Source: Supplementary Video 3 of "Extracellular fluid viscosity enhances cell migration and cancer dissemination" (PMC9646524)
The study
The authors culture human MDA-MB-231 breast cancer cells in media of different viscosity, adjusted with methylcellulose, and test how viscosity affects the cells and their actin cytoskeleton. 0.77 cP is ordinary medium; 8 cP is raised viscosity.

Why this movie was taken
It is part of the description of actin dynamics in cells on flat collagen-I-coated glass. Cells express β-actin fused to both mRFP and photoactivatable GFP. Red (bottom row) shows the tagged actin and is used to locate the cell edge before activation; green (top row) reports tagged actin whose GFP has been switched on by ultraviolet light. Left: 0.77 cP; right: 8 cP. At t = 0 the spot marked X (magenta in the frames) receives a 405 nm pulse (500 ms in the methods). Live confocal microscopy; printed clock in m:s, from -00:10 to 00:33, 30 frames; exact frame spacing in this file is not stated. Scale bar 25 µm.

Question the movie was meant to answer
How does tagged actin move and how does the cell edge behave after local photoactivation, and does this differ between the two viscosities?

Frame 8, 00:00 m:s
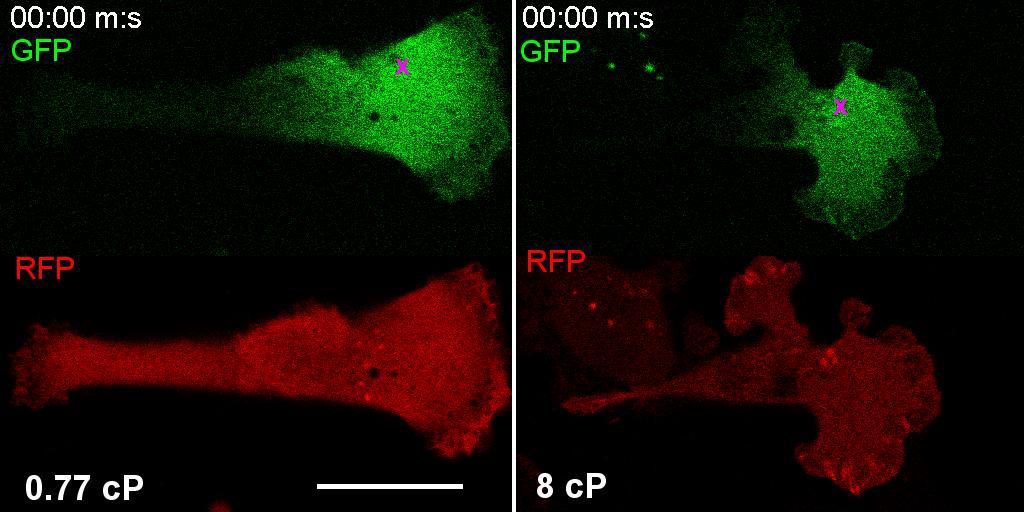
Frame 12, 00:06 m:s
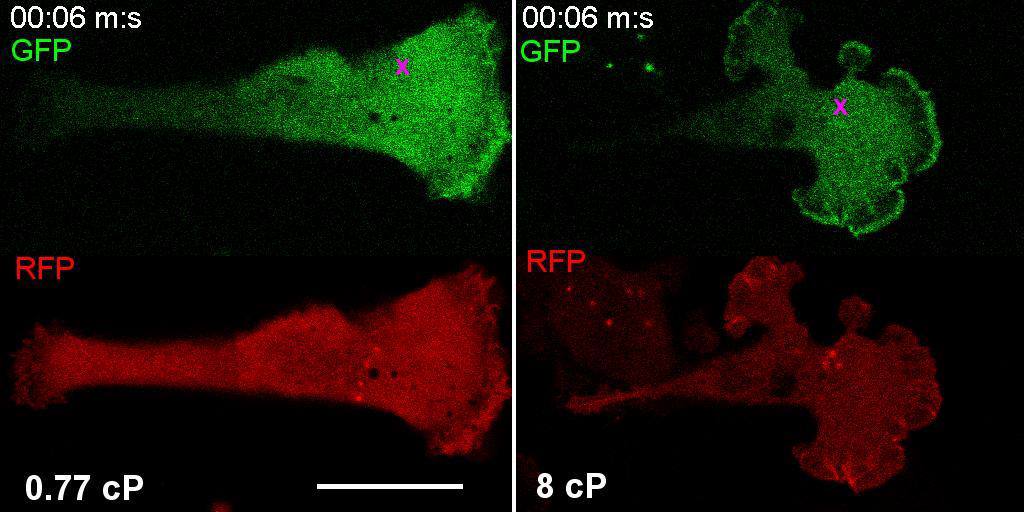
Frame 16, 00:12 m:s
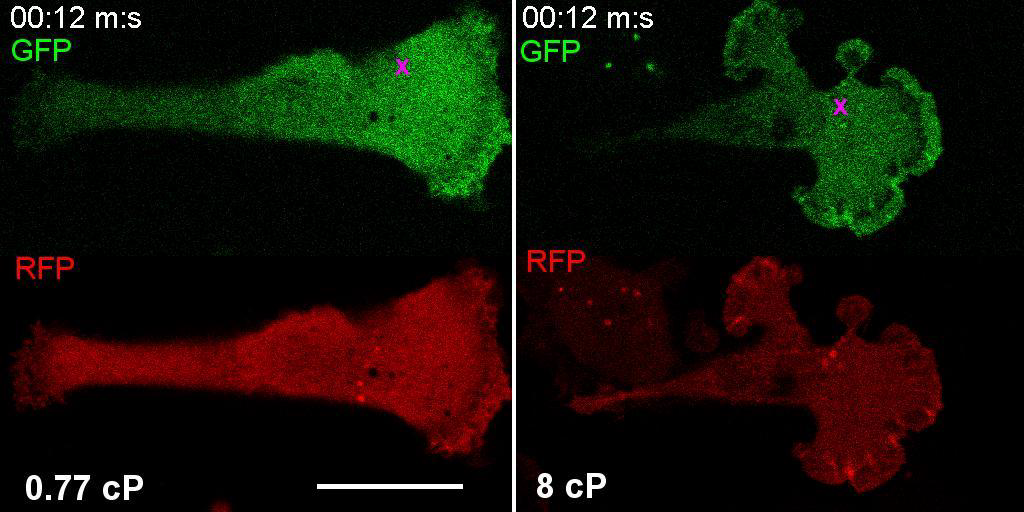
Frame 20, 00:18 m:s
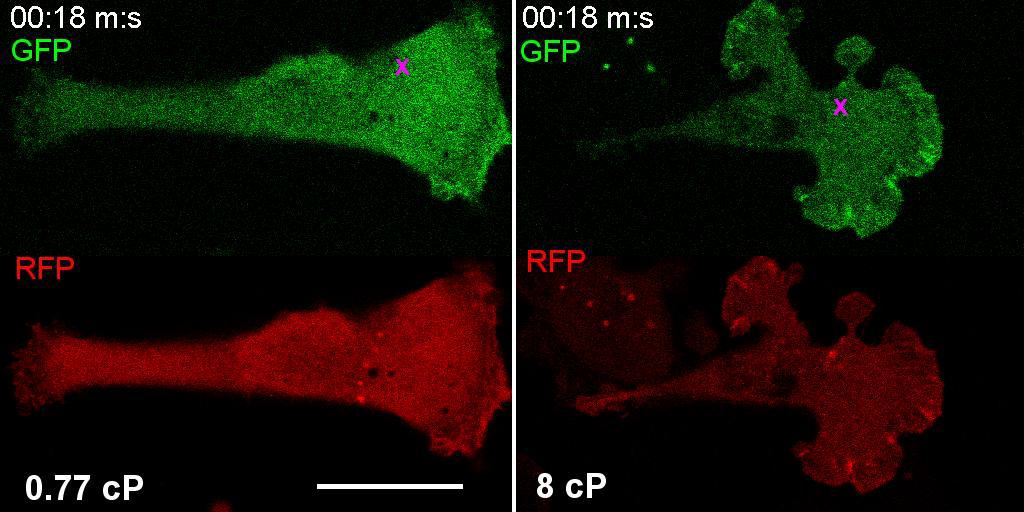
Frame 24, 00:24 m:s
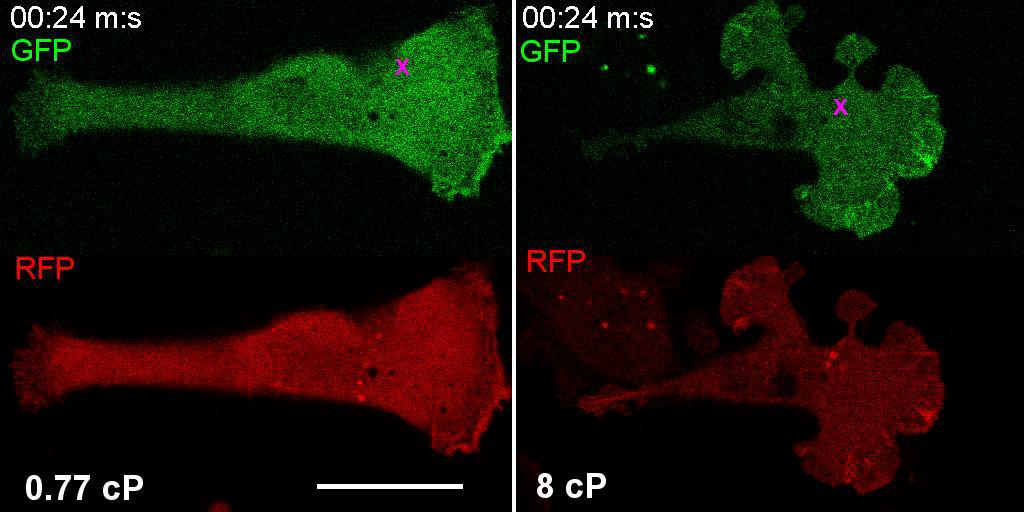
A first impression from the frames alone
Edge-born GFP-actin band flows inward unusually fast while the lobe still advances. Seen: a GFP-actin rim forms at the edge by 2-6 s and thickens inward. Its inner boundary moves at a nearly constant 10-12 µm/min (per the notes) through older network that stays dark, and the strip closes by about 24 s. Known: assembly at barbed ends facing the membrane followed by retrograde flow gives this order, and the notes cite 0.5-7 µm/min for lamellipodia of several cultured cell types. Inference: at raised viscosity this cell may assemble actin very fast with weak coupling to adhesions, yet still gain ground. A constant speed argues against diffusion setting the boundary.

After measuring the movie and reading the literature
New actin flows steadily inward from cell edge
In the one thick-medium cell shown, newly built actin forms at the rim and its inner border slides inward at about 7 micrometres per minute while the forward lobe creeps outward, which is the backward flow the authors already measured and found to be slower, not faster, than in normal medium.

First, the limits. This is 1 cell at 8 cP. The test that would settle the matter, speckle tracking, cannot be run on this file, and its substitute came out mixed. The 0.77 cP cell beside it gives no measurable band, and Video 2 does not show comparable flow by automated measurement.

A cell crawling on glass builds actin at its membrane and carries the network rearward. When light switches on GFP-actin inside it, free monomer should spread, join the network at the rim, and ride inward as a widening band. That is seen here: a rim by about 2 s that thickens inward until the strip behind it closes by roughly 20-24 s.

In 23 of 26 rays in each of two lobes the border could be measured. It moves inward at a median 6.7 µm/min (forward) and 7.3 (lower) in the laboratory frame, while the edge advances 1.9 and 0.9. Relative to the edge this is about 8 to 9, or 9 to 11.5 from lobe averages. The reader's 10-12 is the upper edge-frame value, whereas the cited 0.5-7 is a flow velocity. A straight line beats a square root of time in 2 of 2 lobes, though the lower lobe slows.

Does the network itself move that fast? Late texture behind the border drifts inward at 4.5-6.5 µm/min in the forward lobe and 1.0-5.5 in the lower; patch matching gave 3.2-5.0. An earlier 7.0 included the border. Inward flow is supported, but it equals or falls below the border speed, so exchange of monomer may add to the border's motion. The old strip also does not stay dark: its GFP/RFP ratio nearly doubles by 9 s. Only 1 of 2 lobes gains area through the movie.

The claim of unusual speed at raised viscosity fails. The paper shows this movie in Extended Data Fig. 2i and plots flow in 2k: about 0.12 µm/s at 8 cP, or 7 µm/min, against about 0.35 at 0.77 cP, in at least 36 cells. This cell is near its group mean. The authors read the slower flow as part of a denser edge network, and report that blocking ROCK, TRPV4 or Arp2/3, or depleting myosin IIA, lowers it. Tip-only return of labelled filament actin is older knowledge.

Untested here are adhesion coupling, barbed-end assembly, myosin and the effect of viscosity. What is left as new is a constancy check and an edge-frame sum in one cell. The band is real, ordinary and already reported.

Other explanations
(1) Diffusion or turnover as sole cause, about 5%: edge-born order and linear motion argue against. As a contributor it is likely: the dark trough fills and texture runs slower than the boundary in several windows. (2) Display or focus artefact, under 2%: stable, unsaturated signal, band on several lobes at once. (3) Raised viscosity makes assembly or flow unusually fast, about 3%: contradicted by the paper's plots, 8 cP slower than 0.77 cP in at least 36 cells. Weak adhesion coupling in this lobe is a separate matter, untested: 1.9 of 8.6 µm/min becomes advance, no adhesion marker. (4) Myosin pull adds to the flow: not tested in this movie; the paper reports Y27632 or shMIIA halving flow, with CK666 also lowering it.

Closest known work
Nearest: PMC9646524 (source, opened): same construct, cells, assay and movie, flow at both viscosities. Left as new: only a within-cell check that the boundary speed is near-constant and the edge-frame sum, in 1 cell. PMC2535565 (passages read): lamellipodial flow 0.5-7 µm/min, slowed where adhesions form; this cell's laboratory-frame speed is at the top of that range, not well above it. PMC2652108 (passages read): after bleaching, monomer refills within 6 s and filament actin returns only from the tip; B16 melanoma. PMC2855347 (passages read): model in which diffusion delivers labelled monomer to the edge. PMC3895011 (passages read): MDA-MB-231 edge actin recovers after bleaching, tau about 4 s; no viscosity. PMC13015326 (passages read): preprint on methylcellulose and Arp2/3 density; faster flow on poly-L-lysine, flow not compared across viscosities in the passages read.

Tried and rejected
RFP texture as an activation-independent speed test: inconclusive. Ray shear gave pooled peaks -0.5 to -2.5 µm/min, dominated by the edge; excluding the edge zone, medians 2.2 forward and 3.5 lower with wide spread; patch matching 1.5-3.7. Shear correlation on six hand lines scattered from 13.2 inward to 1.4 outward and least squares gave mostly 0.4-6.2 inward, not used. GFP patch matching gave 3.2-5.0, below the boundary speed; video-codec fixed pattern may bias it low, but I did not prove that. By-eye RFP stripes parallel to 8 µm/min guides: not relied on. 0.77 cP cell in this movie: no inward-widening band could be followed in 5 kymographs, so no paired control, and its lack of visible fast flow does not illustrate the paper's faster mean. Video 2: first pass failed, rerun mixed.

